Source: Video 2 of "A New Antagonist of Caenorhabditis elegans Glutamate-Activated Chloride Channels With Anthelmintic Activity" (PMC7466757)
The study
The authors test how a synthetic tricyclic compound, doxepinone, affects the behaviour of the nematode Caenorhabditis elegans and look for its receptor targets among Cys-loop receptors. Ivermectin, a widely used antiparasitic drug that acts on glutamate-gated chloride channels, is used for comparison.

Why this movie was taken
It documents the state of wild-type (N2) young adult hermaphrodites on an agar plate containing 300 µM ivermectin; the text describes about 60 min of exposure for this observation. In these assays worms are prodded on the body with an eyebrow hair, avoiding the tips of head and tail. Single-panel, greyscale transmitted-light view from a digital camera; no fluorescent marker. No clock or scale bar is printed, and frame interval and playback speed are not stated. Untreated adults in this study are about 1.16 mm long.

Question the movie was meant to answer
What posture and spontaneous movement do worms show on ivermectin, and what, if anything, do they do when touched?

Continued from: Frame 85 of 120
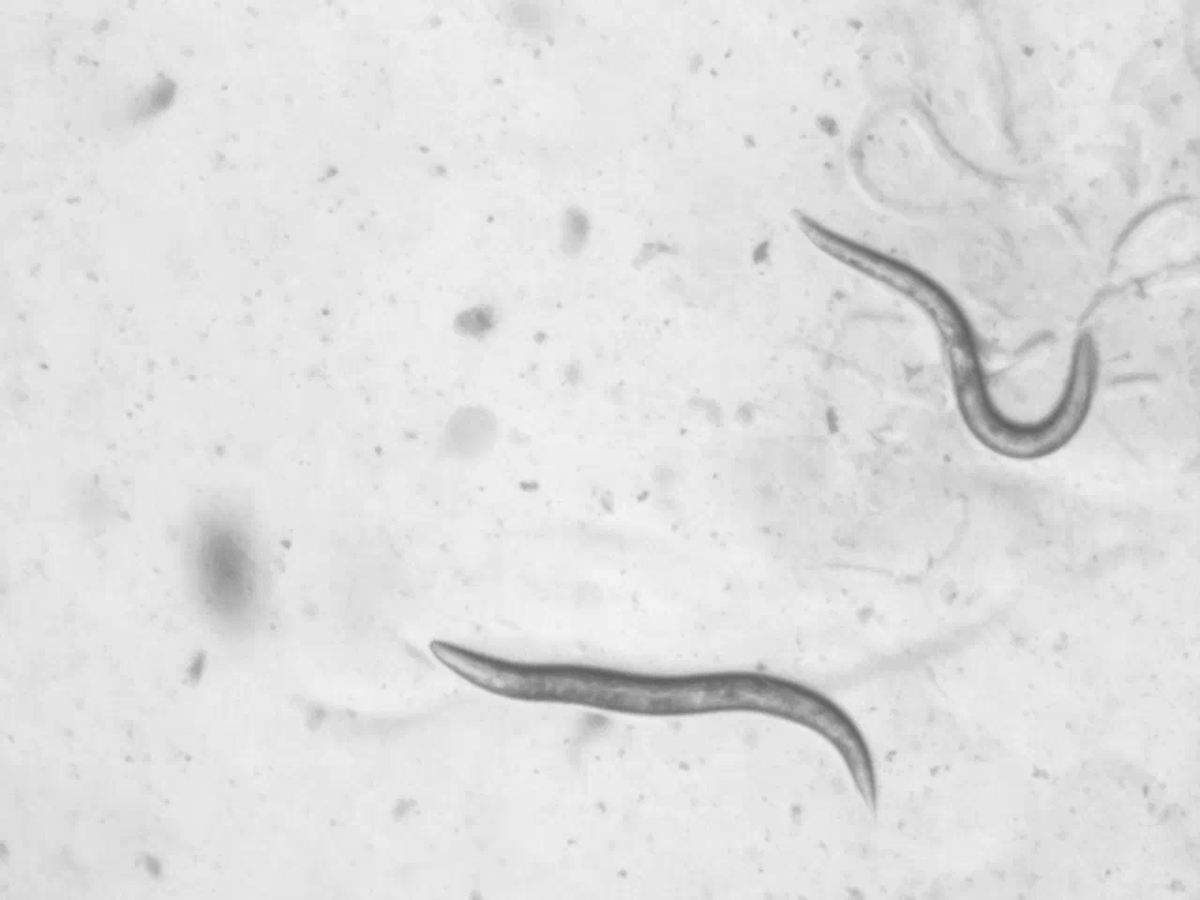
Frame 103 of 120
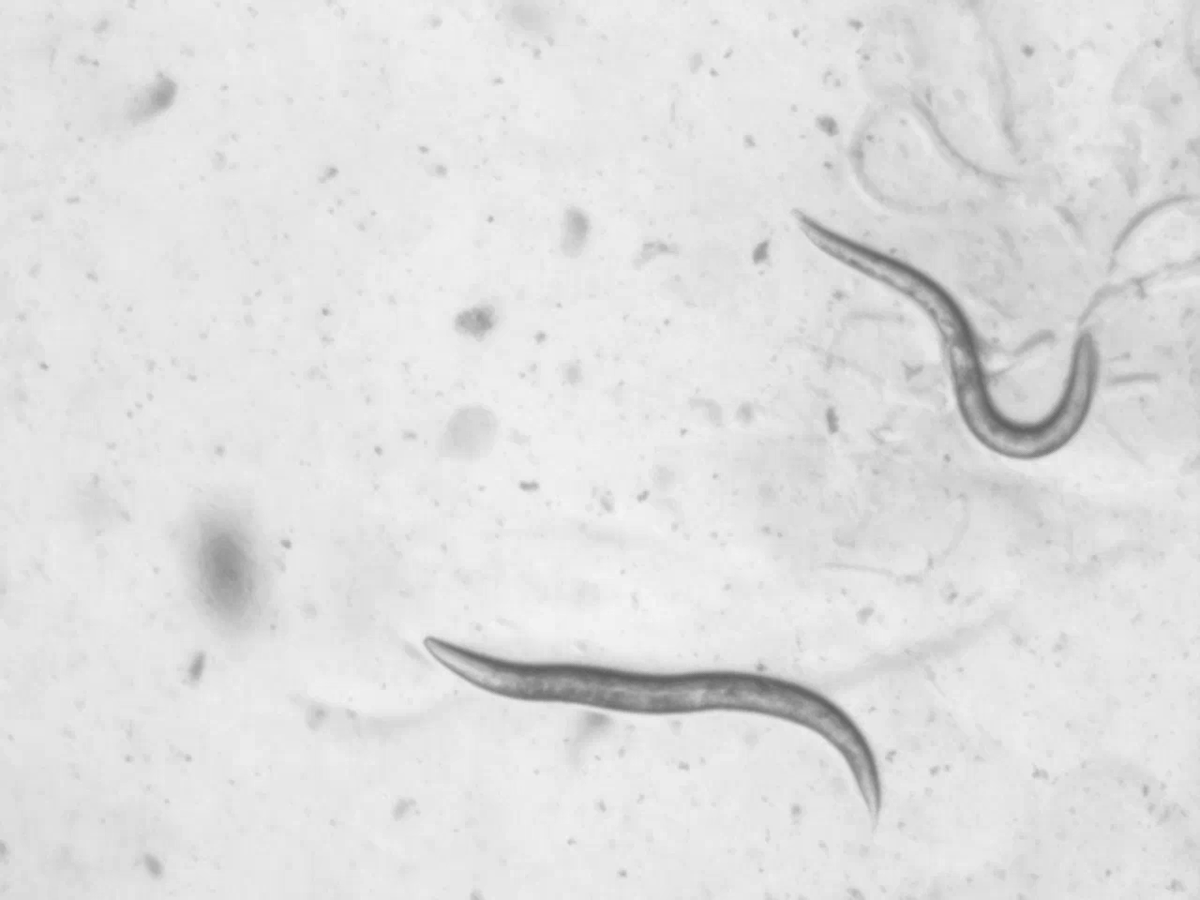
The S-shaped worm is slowly re-lengthening, probably because body-wall muscle that shortened it after the touch is now relaxing. Its probable head creeps forward while its tail slides backward along its own curve. The gradual extension totals roughly 3% of body length and regains only part of the earlier shortening. The hair is absent, so nothing is pulling on the worm.

Opposite movement of the two ends is not a reversal. As longitudinal muscle tension falls, internal pressure and the deformed cuticle would push both ends out against water-film drag. A shortening to below resting length followed by slow recovery is what a contraction and relaxation would give, though slow tissue viscoelasticity may set part of the pace.

No bend travels and the head makes no foraging sweep, so the surviving muscle activity has not produced locomotion. The untouched worm remains motionless.

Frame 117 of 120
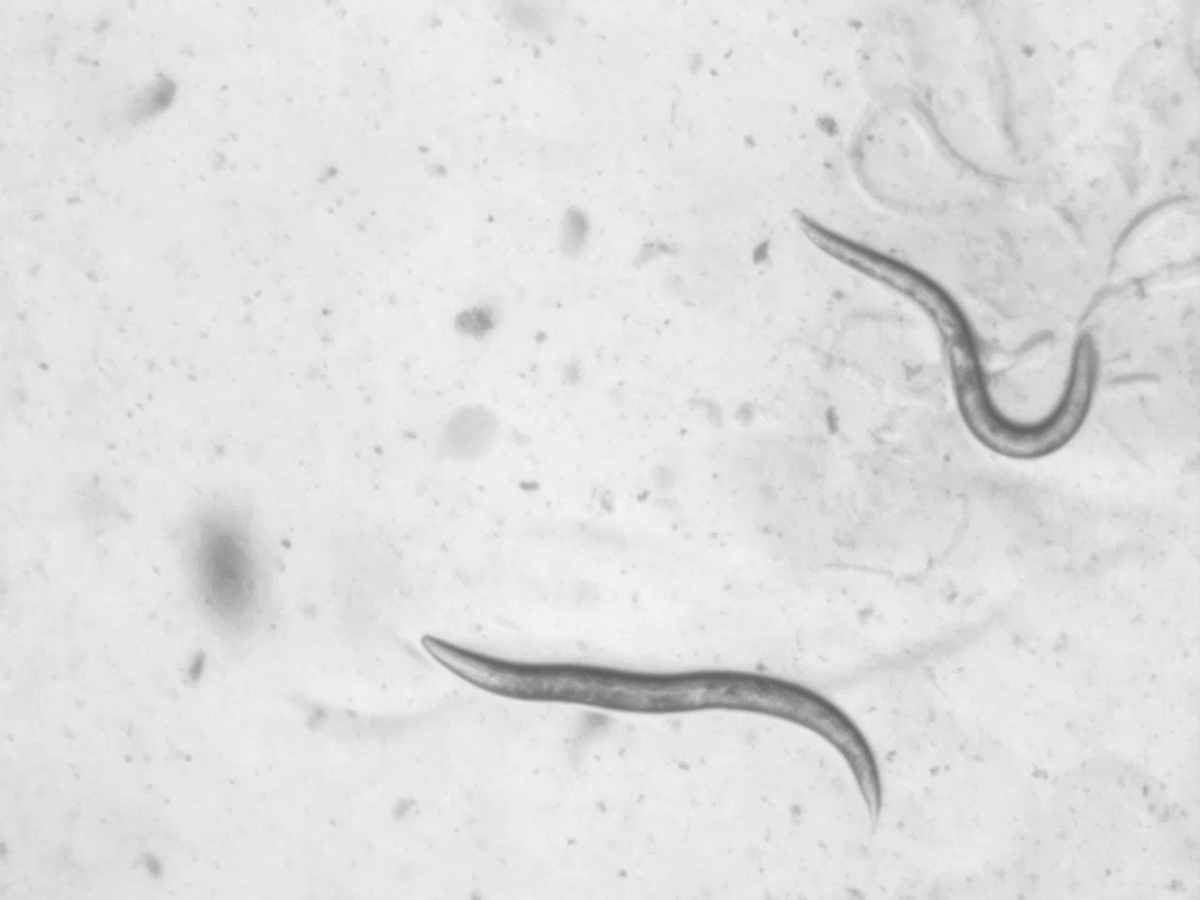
The S-shaped worm is still re-lengthening, but far more slowly, as its shortened body settles back toward resting length. The probable head creeps forward by only about 0.5% of body length while the tail, which had been sliding backward, now stays in place. Roughly half of the shortening from its pre-touch length has been regained.

This slowing fits internal pressure and deformed cuticle pushing out the body as muscle tension fades, with water-film drag holding the rear. Slow viscoelastic recovery without muscle would slow in the same way, so this stretch alone does not show how the worm relaxes. The creep runs headward, but without a travelling bend or foraging sweep it is not delayed forward crawling.

The untouched worm has kept its U-shape throughout, with no spontaneous movement. Together the two worms fit a stationary paralysis, in which the untouched worm stays still but the prodded one contracts along its body, more than a fully flaccid, unresponsive state. In other work, worms on the same dose were likewise stationary yet responsive to prodding (PMC3990606). Which part of the circuit has lost coordinated movement remains unresolved.

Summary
Body touch normally excites touch receptor neurons, which drive command interneurons, motor neurons and body-wall muscle into forward escape or reversal. In other work, ivermectin opens glutamate-gated chloride channels and silences excitable cells along such routes. Time is given by frame number only: the frame interval is unknown, and a new picture appears only about every third or fourth frame, so apparent pauses between them mean little.

In frames 1–30 both worms lay in fixed, uncoiled bends without crawling or visible head foraging. The hair probably met the S-shaped worm at frame 34 and clearly pressed it by frame 40. It then slid toward the probable head until release around frames 65–68. The body dented, slipped and was dragged, but started no travelling bend. Right after release the worm contracted: by frame 75 it had shortened by about 8%, to about 10% below its pre-touch length, with the head drawn back and the tail pulled slightly in. From about frame 78 it re-lengthened, tail first, regaining roughly half by frame 117, increasingly slowly. The untouched worm kept its U shape throughout. This fits stationary paralysis with a surviving prod-evoked muscle contraction, not a fully flaccid, unresponsive state.

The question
Posture and spontaneous movement are clear for these two worms: they hold shallow S or deeper U bends, neither coiled nor obviously hypercontracted, and do not move before touch (frames 1–30). The untouched worm stays still to frame 117.

Touch evokes no crawling or travelling bend, but the one worm prodded shortens along its whole body on release (68–75) and then slowly re-lengthens (78–117). Because it became shorter than before it was touched, recoil from dragging alone does not explain this; muscle contraction is the best reading. In other work, adults on the same dose for 2 h were also stationary but responsive to prodding (PMC3990606), and in the companion movie a prodded doxepinone-treated worm shortens by about 6%. The movie tests one worm in one episode, has no untreated worm or time scale, and cannot say where coordination is lost.

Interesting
First, the contraction came right after release, shortened front and rear halves alike and made no wave. It could be an off-response of touch neurons, a summed response to the whole stroke, or direct excitation of muscle by the prod. I am fairly confident that it is active but not how it was triggered. Muscle calcium imaging, *mec-4* mutants and freshly killed worms dragged identically would test this.

Second, re-lengthening began at the tail while the head still held (78–85); then both ends moved apart (85–103) and recovery slowed (117). This could be muscle relaxing against internal pressure, paced by passive viscoelastic recovery; I have low confidence in how much each contributes. Comparing length recovery with muscle calcium, and with recovery after direct optogenetic muscle activation, would help.

Third, touch left the S-shaped worm straighter (68), yet its bends had partly returned by frame 117, resembling frame 1. Residual muscle tone, cuticle elasticity or its own agar groove could restore them. I am fairly sure of the return but not its cause. Repeating the touch on fresh, smooth agar, with and without muscle relaxation, would separate these.

